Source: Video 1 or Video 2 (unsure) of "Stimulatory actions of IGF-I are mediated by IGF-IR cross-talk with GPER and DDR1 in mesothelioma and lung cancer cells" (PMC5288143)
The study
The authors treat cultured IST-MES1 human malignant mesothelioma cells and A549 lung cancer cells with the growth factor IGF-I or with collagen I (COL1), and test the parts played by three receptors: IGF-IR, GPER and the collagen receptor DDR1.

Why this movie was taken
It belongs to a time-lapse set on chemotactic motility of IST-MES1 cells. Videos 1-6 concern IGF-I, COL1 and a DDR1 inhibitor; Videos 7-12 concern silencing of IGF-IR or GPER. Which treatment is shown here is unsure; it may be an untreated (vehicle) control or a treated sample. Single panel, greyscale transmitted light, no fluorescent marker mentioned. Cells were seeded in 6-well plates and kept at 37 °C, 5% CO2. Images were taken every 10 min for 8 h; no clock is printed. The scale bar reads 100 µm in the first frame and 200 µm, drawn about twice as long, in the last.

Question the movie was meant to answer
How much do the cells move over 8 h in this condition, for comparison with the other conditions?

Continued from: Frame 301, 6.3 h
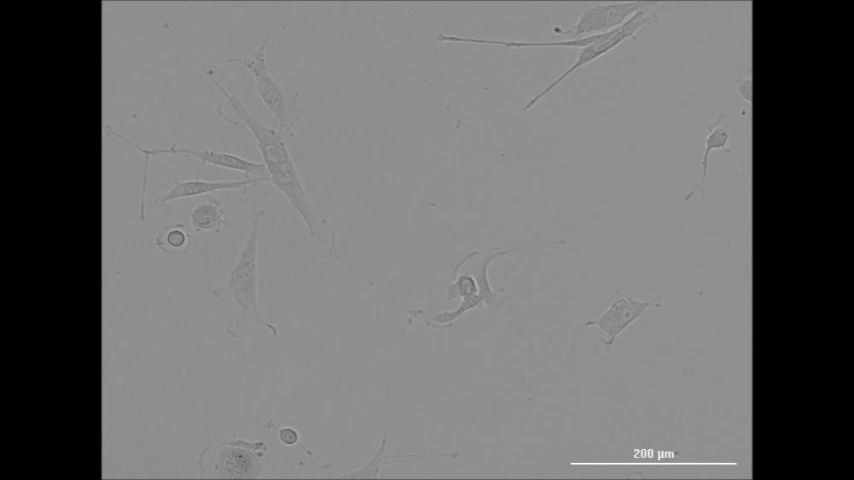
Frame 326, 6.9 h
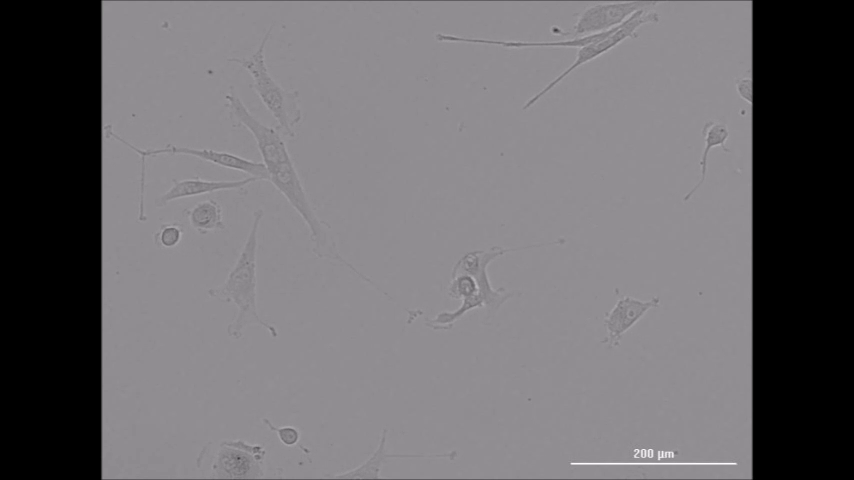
The longest spindle's upper anchor has given way, the first clear tail release in this movie. The thin tail still reached the attached dark speck at 6.3 h; by 6.4 h its end sat about 30 µm closer to the body, blunt and ruffled. Probably contraction and stored tension overcame the last adhesions. The speck has lain beside the tail since the start, so it was not shed here; the real remnant is the tail's old splayed foot, still on the plate roughly 75 µm beyond the speck, to which the tail had already thinned out of sight. The lower veil persists, but the nuclei have barely moved, so release has shortened the cell rather than carried it forward.

The isolated angular cell lost its left corner more gradually, drawing it in by about 20 µm over half an hour while the right corner held. Its nucleus has shifted some 5 µm toward that held corner, so lost adhesion could be starting to bias it. The lower-left round cell became oval and moved about 7 µm, away from the compact cell, with its skirt reduced; rolling or weak attachment could explain this.

A rounded body newly seen in the central group's arch is probably another floater.

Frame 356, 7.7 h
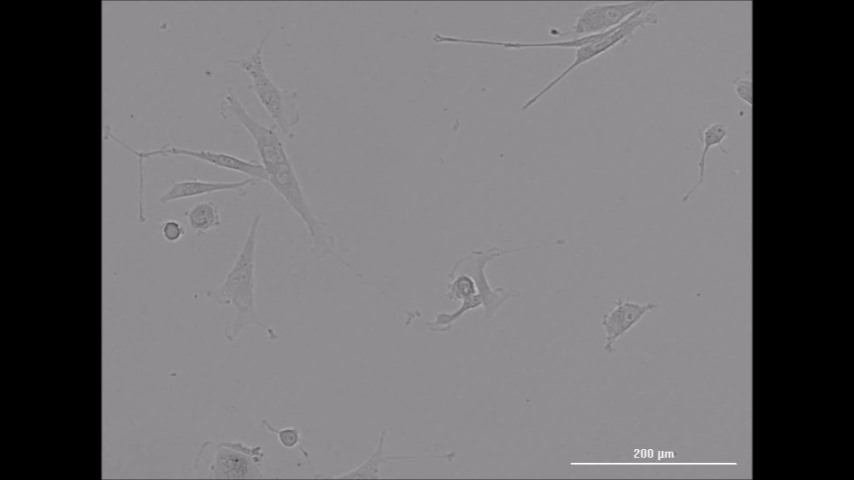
After losing its upper anchor, the longest spindle has not moved forward, and its lower thread is now slackening too. A bead on the thread, which had crept toward the cell for hours, has slid about 12 µm closer since 6.9 h, mostly after 7.2 h. Over the same time the corner of the lower veil that the thread had held out drew back about 10 µm, leaving a smaller, rounder fan. Probably the thread is giving way near its far end. The blunt upper end has opened a thin, scalloped rim, so actin is rebuilding protrusions at both poles; release of the tail has not given the cell a single front, and its nuclei stay put.

The lower-left round cell has moved back about 8 µm, closing on the compact cell, while becoming rounder and losing most of its skirt. A knobby strand bridged the two around 7.2-7.3 h, so it may have been pulled by a tether, though rolling of a weakly attached cell remains likely. It has not divided.

The isolated angular cell has lowered its upper spikes and extended its lower foot into a distinct knob. Its nucleus has not continued toward the right corner, so the bias I suggested did not last. The body in the central arch left by 7.2 h, confirming a floater.

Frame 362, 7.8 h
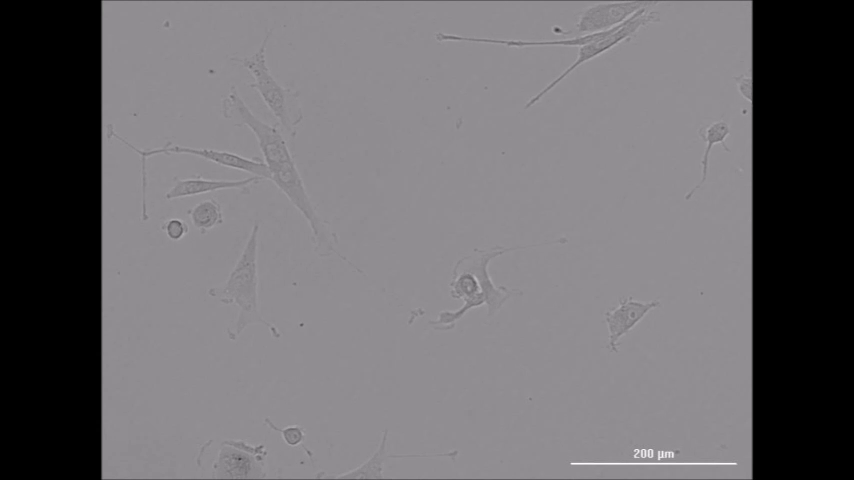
Two attachments give way over this step. The triangular spread cell below the round pair has released its upper anchor: the tip had narrowed to a bare point by 7.7 h, then drew back about 14 µm within the next 10 minutes, while both basal feet stayed in place. Contraction probably overcame the adhesions at that tip. Over the same step the ragged peg on its flank became a smoother, rounder lobe, so protrusion may be favouring the base, but the body has not clearly travelled.

The longest spindle's thread can no longer be followed to the central group. It now stops at a dark bead that keeps sliding toward the spindle, which fits a thread that has parted and is being reeled in, though so thin a line could also be lost to poor contrast. In other cells, retraction fibres eventually break in this way (PMC5674152). The spindle keeps its small lower fan, with a smooth front, and its upper rim. The isolated angular cell's lower knob has split into fine spikes.

With the recording nearly over, the cells remain active at their edges but make little net progress with neither IGF-I nor COL1 added and DDR1 inhibited.

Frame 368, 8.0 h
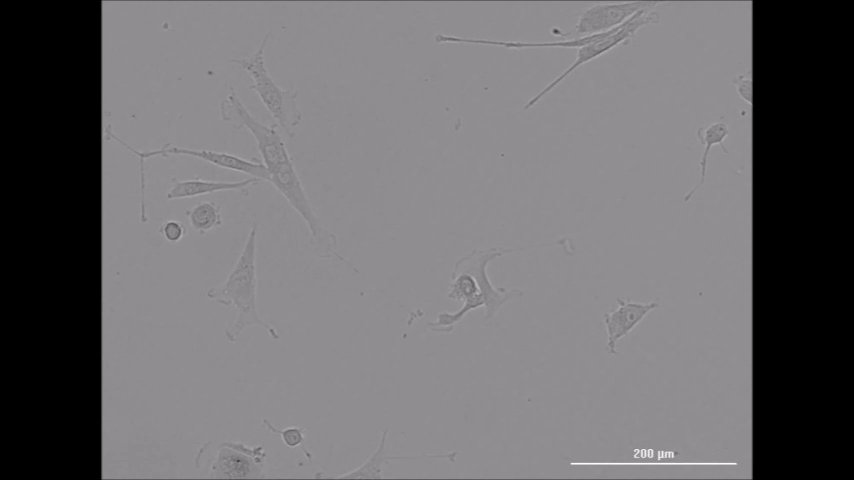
The attached cells end the 8 h still tethered, with only edge changes over these last 10 minutes. The triangular cell's upper tip has not drawn back further once the small shared shift is allowed for. Its release was therefore a single quick step, and the tip has probably been caught by remaining adhesions.

The longest spindle keeps its upper rim and its small lower fan. Its shortened thread ends at a dark bead that has slid another few micrometres toward the cell, nearly 20 µm since 7.2 h, about as far as in all the hours before. That acceleration supports a thread parted near its far end and now recoiling. The isolated angular cell's lower spikes have merged into a blunter foot. A bright, hooked object now lies against the foot of the central spread cell's long process, but the foot beside it is unchanged, so it is more likely drifting debris than new spreading.

Overall, these cells protruded actively and several anchors gave way, but none of the releases led to sustained travel; the one body that clearly moved was drawn slowly toward an attached end. Motility is low without added IGF-I or COL1 and with DDR1 inhibited, and this movie alone cannot say how much of that is due to the inhibitor.

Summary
Crawling cells need four coupled steps: actin-driven protrusion, new adhesion at the front, myosin-driven contraction and release of the rear. Over 8 h these IST-MES1 cells, given vehicle plus a DDR1 inhibitor, mostly performed the first. Lamellae, spikes and knobs formed and withdrew within tens of minutes, while long processes stayed anchored and most bodies remained in place. The longest spindle built a lower fan by 3.1 h, lost much of it from 3.5 h, rebuilt it by 4.6 h and kept a smaller one to the end. The isolated angular cell kept redistributing its protrusions among several corners. One body did travel: that of the elongated central cell was drawn about 15-20 µm to the base of the spread cell, mainly between 3.5 and 6.5 h.

Release came late. The spindle's upper tail recoiled about 30 µm between 6.3 and 6.4 h, its lower thread slackened from about 7.2 h and probably parted by 7.8 h, and the triangular cell's upper tip retracted about 14 µm at 7.7-7.8 h. Contraction therefore probably could overcome mature adhesions, but the spindle kept thin edges at both ends and neither cell travelled. Protrusion without a lasting front probably limited migration. I saw no division; the loose bodies drifting past were not migrating cells.

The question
Cells in this condition move little. After subtracting the roughly 30 µm shift shared by the field, most bodies stay within about 10 µm of their starting positions over 8 h. The spindle's nuclei move about 2 µm and the angular cell's about 6 µm. The far-right cell's body creeps about 14 µm while its lower foot stays fixed, the branched cell's nucleus about 14 µm, and the elongated cell's body 15-20 µm, so even these average only 2-3 µm per hour.

The title card identifies the condition as vehicle plus DDR1 inhibitor, with neither IGF-I nor COL1. In the vehicle-only movie, over the same number of images, most cells also moved little, though one travelled roughly 60 µm. In the IGF-I movie cells entered an open area, and with IGF-I plus inhibitor they mostly stayed near their places. These comparisons are by eye, from one field each, and the movies hold different numbers of images. They fit a low baseline but do not show that the inhibitor lowers it. In breast cancer cells DDR1 associates with IGF-IR, and IGF-I drives its phosphorylation (PMC4599258).

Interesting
1. The spindle with two nuclei in tandem lost its upper tail and probably its lower thread without advancing. The tail's old splayed foot stayed on the plate, roughly 75 µm beyond the last visible attachment. Anchorage may not be what limits its travel; a binucleate cell may also polarise poorly. The tail release is clear, the cause speculative. Membrane, nuclear and paxillin labels, with local Rac activation at one end, would test this.

2. The lower round cell, with one thread at 0.0 h, has thin processes on two sides by 5.5 h, and the newer one is longer at 8.0 h, yet its body neither spreads nor clearly travels. It may be polarising with weak adhesion. The outgrowth is fairly certain. Live actin and tubulin imaging on plates of graded collagen density would test this.

3. A dark-ringed body persists at the central spread cell and becomes more oval. A ragged lamella extends straight from it, and the lower-left round cell takes on the same dark rim as it loses its skirt, so most simply it is a rounded cell lying on or against the spread cell. Engulfment, as in entosis, is less likely but not excluded. Confocal sections with membrane and lysosome markers would separate these.

